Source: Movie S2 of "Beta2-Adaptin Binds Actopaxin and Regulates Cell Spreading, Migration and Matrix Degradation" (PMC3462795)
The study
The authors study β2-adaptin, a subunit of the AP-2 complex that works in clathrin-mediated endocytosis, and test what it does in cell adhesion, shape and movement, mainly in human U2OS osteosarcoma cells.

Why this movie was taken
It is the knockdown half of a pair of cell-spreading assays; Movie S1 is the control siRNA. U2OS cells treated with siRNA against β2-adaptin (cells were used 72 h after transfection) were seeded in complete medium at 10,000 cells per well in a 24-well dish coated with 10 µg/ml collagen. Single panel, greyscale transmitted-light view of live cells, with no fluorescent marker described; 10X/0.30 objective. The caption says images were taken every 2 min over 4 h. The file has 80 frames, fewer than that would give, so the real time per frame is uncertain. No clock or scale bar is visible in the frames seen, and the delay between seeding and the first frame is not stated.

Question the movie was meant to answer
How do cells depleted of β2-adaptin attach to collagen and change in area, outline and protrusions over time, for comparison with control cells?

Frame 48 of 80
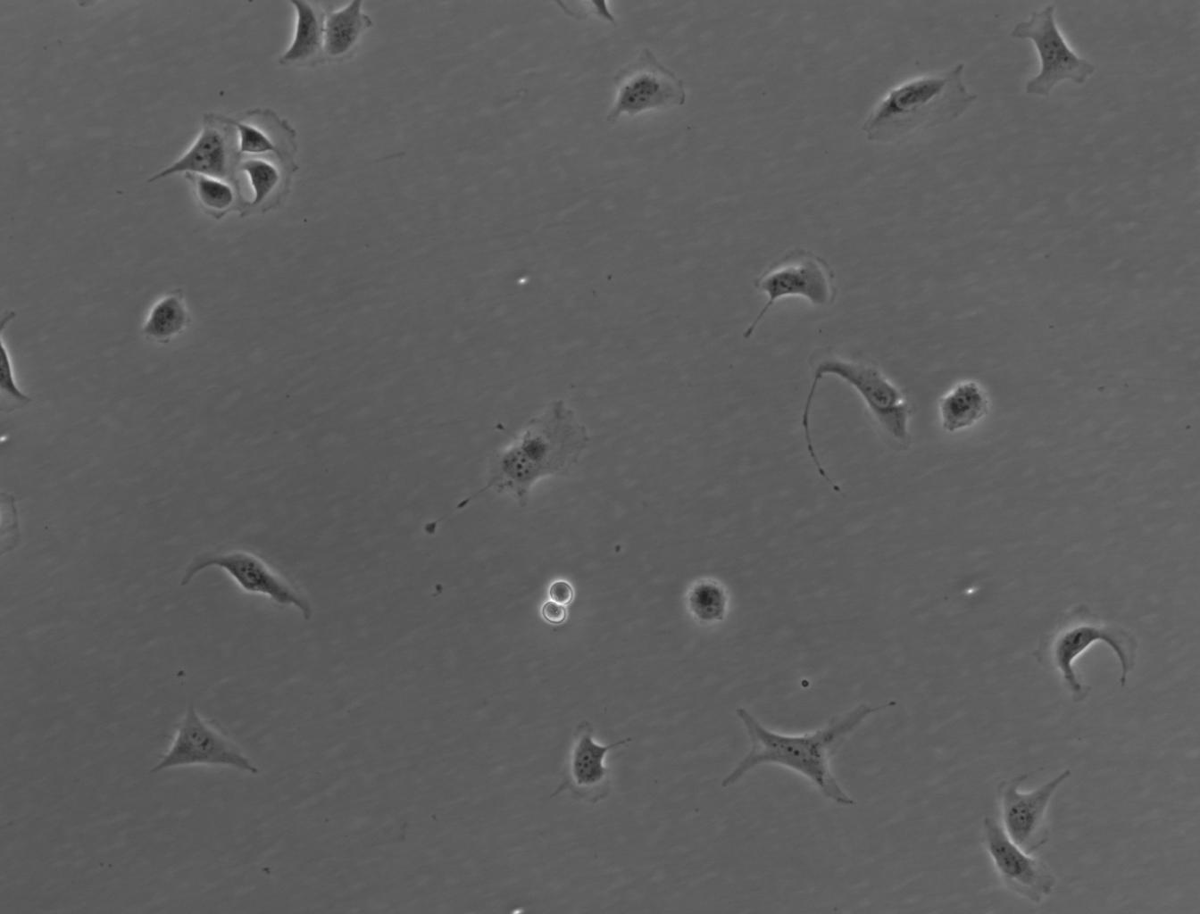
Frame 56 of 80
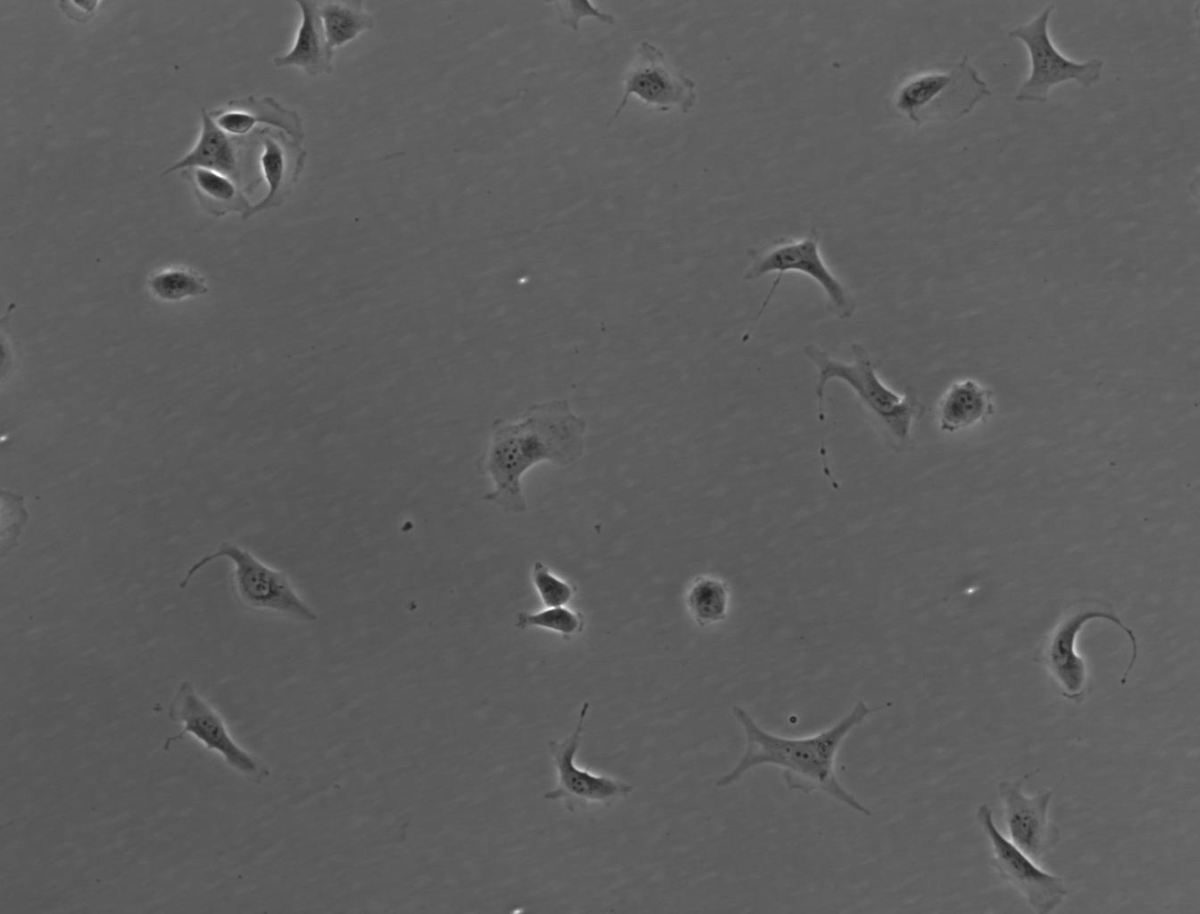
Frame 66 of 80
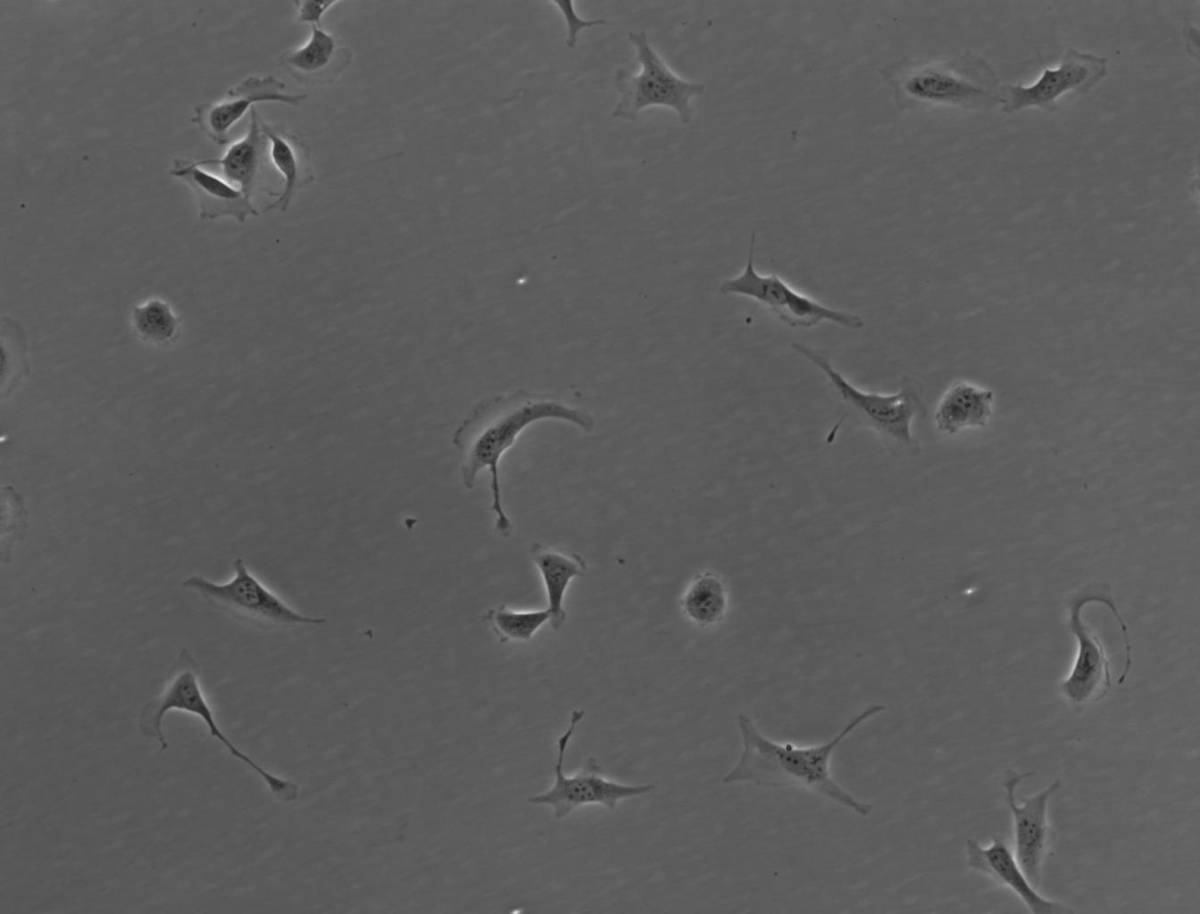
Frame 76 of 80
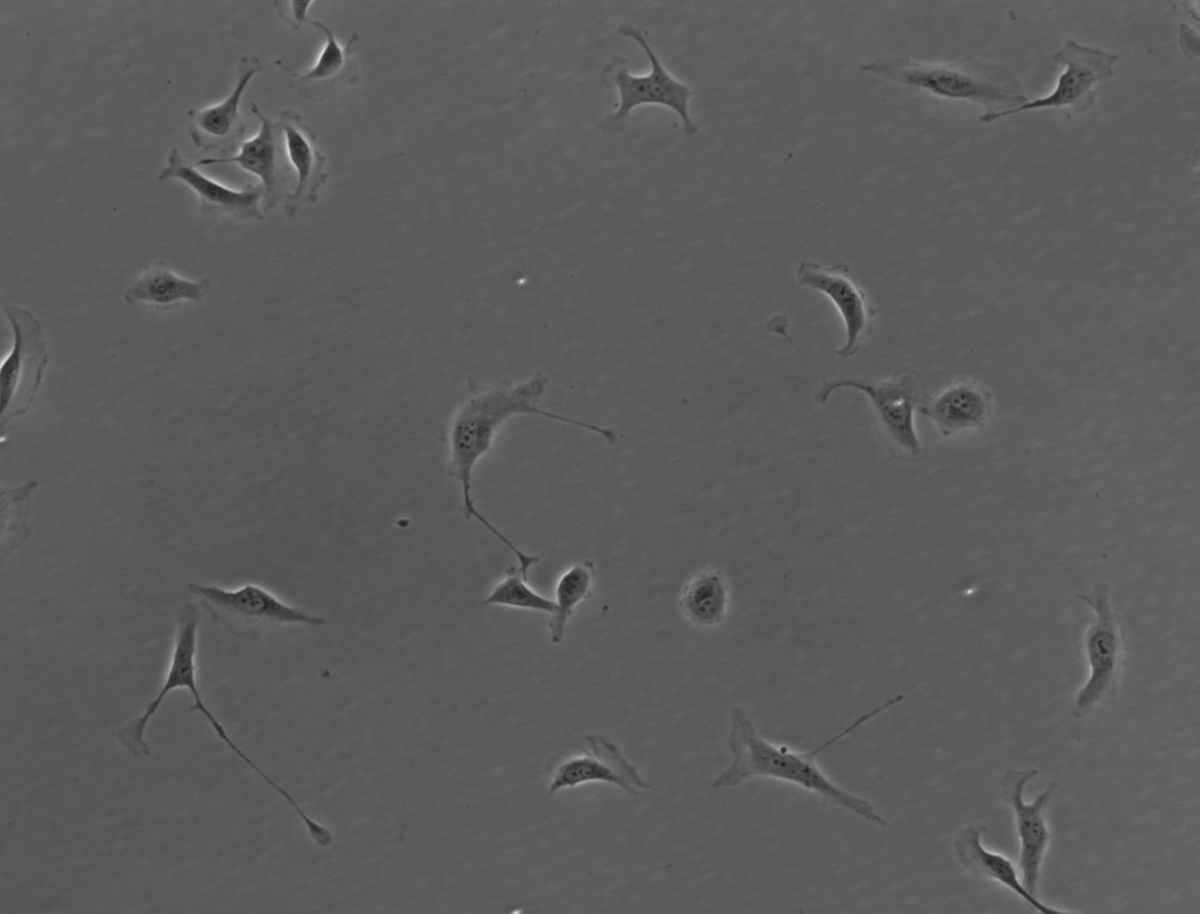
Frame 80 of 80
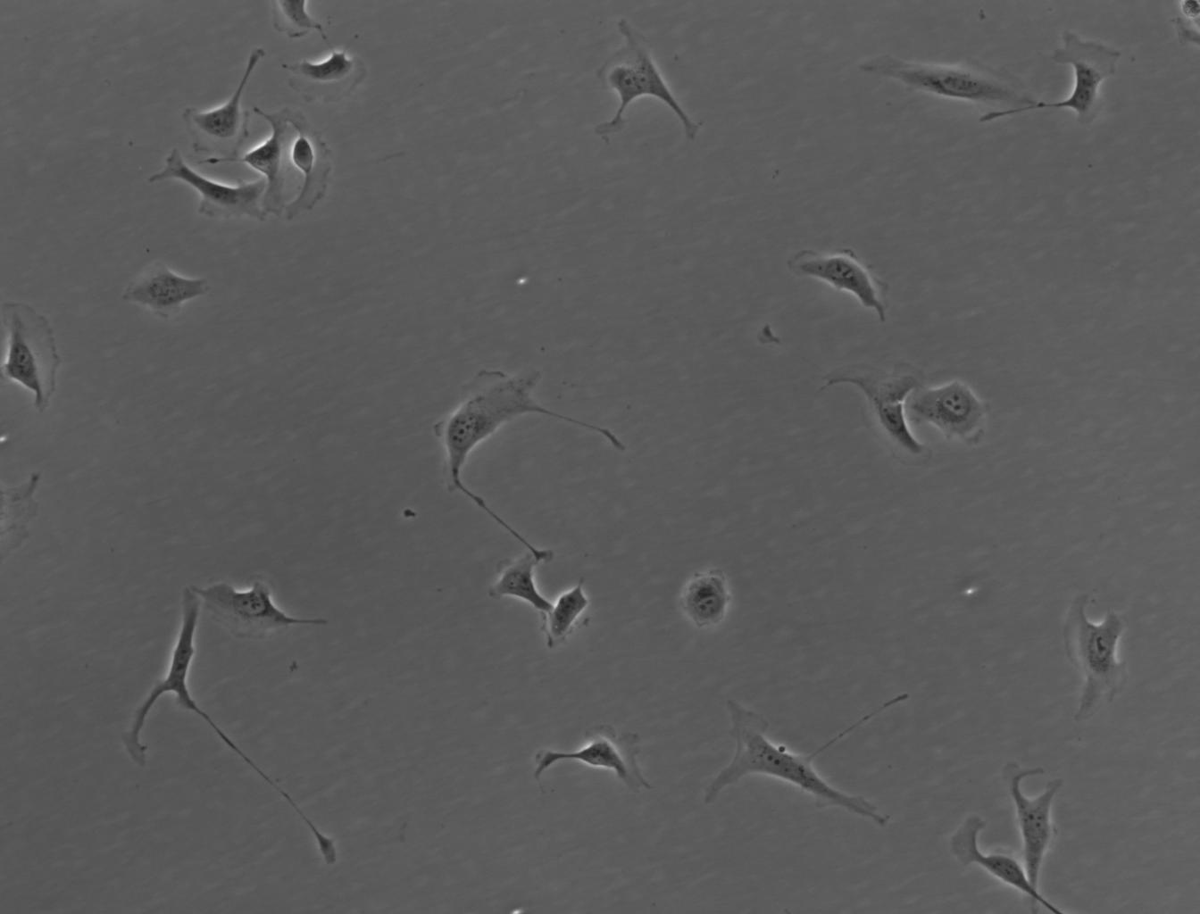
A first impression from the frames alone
A tethered foot crawls steadily outward along the tether axis while the body moves the opposite way. Seen: from about frame 61 the small fan-shaped foot advances in nearly a straight line, in line with its thread, at a roughly even pace. Its displacement is at least comparable to that of the body, which moves the other way. Established: in other systems, cell fragments can crawl autonomously, and tension or membrane pull can bias polarity so that the loaded side becomes the rear. Inference: the tether may be the polarity cue, its inward pull marking the foot's rear so that the foot behaves like a tethered mini-cell. This would explain why several 'tails' lengthen from both ends, and it differs from a passive slow-release tail. Any AP-2 role (front receptor recycling, adhesion turnover) is untested.

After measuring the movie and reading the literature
Cell's far foot crawls off, drawing a thread
In a β2-adaptin-depleted cell a small fan-shaped foot crawls away from the body and draws out a thread; it faced outward before the thread formed, but in one other cell a similar foot that came loose kept moving while losing its direction, so the thread may help keep a course it did not set.

The cause cannot be tested in this movie: there is no marker, force reading or controlled cut. The motion can be measured, and it is real in one cell.

From about frame 60 the neck behind a small fan thins into a thread and the fan moves off. Its dark core goes about 94 px in frames 62-80, against about 53 px the other way for the body proxy, on specks stable to about 0.1 px. A bead on the thread hardly moves while the foot goes 45 px, and the foot continues after the body has stopped along that axis. That fits crawling, not recoil. Beads were fixed in only 1 of 2 threads; on the second thread the bead moved toward the body.

The idea that the tether tells the foot where to go splits in two. As the starting cue it fails: the fan faces outward before the thread in 3 of 3 feet followed from early on. As a cue that keeps direction it remains open, and one result speaks for it. The central cell's early foot travelled straight while threaded (ratio 0.92, 3.4 px per frame, frames 42-54). Its thread faded by eye at about frames 54-56, and it then wandered at 2.7-3.1 px per frame with a ratio of about 0.2. This resembles the cutting test the first reader proposed, but it is one event, in a rounded and perhaps damaged fragment. Against it, 2 of 2 other late feet turned 37-73° off their threads while attached, one near neighbouring cells, and the early foot itself first moved sideways to its thread.

Across both movies 6 of 11 thread-linked tips advanced and 5 did not. The choice was not blind. A visible fan is not a sufficient account, because the early foot advanced without one. The control has one slow advancing foot (0.8 px per frame), so the form is not unique to knockdown, and a speed difference rests on 3 feet against 1.

The source paper reports multiple lamellipodia and lost polarity, citing these movies, and Fig. 4B shows fans on necks. Figs 1, 5, 6 and S1 add nothing on this point. Neurite elongation (PMC5544698) and Nckap1-null protrusions (PMC7407199) are the nearest other behaviours opened. What is left is modest: an outward-crawling foot drawing a thread, and a single separated foot that kept moving but lost its course.

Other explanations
1. Thread sets the foot's initial polarity. About 0.07. Against: fan precedes thread in 3 of 3 feet.

2. Thread maintains or straightens an existing polarity. About 0.35; compatible with the best explanation. For: straightness lost when one foot separated, speed nearly kept (1 of 1); index speed rises as its neck thins. Against: 2 of 2 other late feet turned off the thread axis by 37-73° while still attached, one of them near neighbouring cells and one with no neighbour in view. The early foot also moved sideways to its thread at frames 34-40, before lining up. In frames 46-54 its heading differed from the bead-to-foot line by about 14-38°. The loss of direction could equally be fragment damage, rounding or loss of supply.

3. Passive recoil or slack pushing the index foot. About 0.03: thread straight, beads fixed.

4. Detached foot merely drifting or loosely attached. About 0.25 for that one fragment: its path is smooth (mean cosine of turn 0.63), but no fan was visible.

5. Drift or object swap. Below 0.01 for the index foot.

6. AP-2-specific. Cannot tell: 3 measured late knockdown feet at about 2-6 px/frame versus 1 control foot at 0.8.

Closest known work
Nearest for the structure: PMC3462795 (source, passages and figures opened): multiple lamellipodia and lost polarity in the same cells. Left over: a foot followed in time, drawing out a thread, and one that wandered after separation.

Nearest for the motion: PMC5544698 (passages opened): neurite tip advance with bulk forward movement of distal material. The index thread's beads were fixed instead; on the other thread the bead moved toward the body.

PMC7407199 (passages opened): Nckap1-null fibroblasts on collagen extend one long tip-adherent protrusion, and the body follows. Here the body goes the other way.

PMC4900667 (passages opened): membrane tension limits actin assembly in neutrophils; tethers measure tension. Not a tether-guided foot.

Abstracts only: PMC2913244 (contact-dependent polarity), PMC5206284 (lamellipodial fragments switching between still and moving). Ten searches used; classic work on fragment motility and on cells torn by their own traction was not retrieved, so absence from print is not shown.

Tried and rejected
Withdrawn after this check: my earlier statement that a fan at the tip, rather than being tethered, goes with advance. One rounded foot advanced without a visible fan, and a blunt leg stayed put.

Narrowed: fixed beads hold for the index thread only.

Failed measurement: the thread-contrast profile gave about zero even when the thread was visible by eye, so the time of separation (about frames 54-56) rests on the images alone.

Other failures: whole-frame phase correlation; automatic tip tracking that switched onto a neighbour for the central lower foot and onto a bead in one S1 tail; automatic front reading spoiled by background streaks. A bead test on the central lower foot's thread gave no usable bead. The index cell's left foot was not tracked and is not counted.

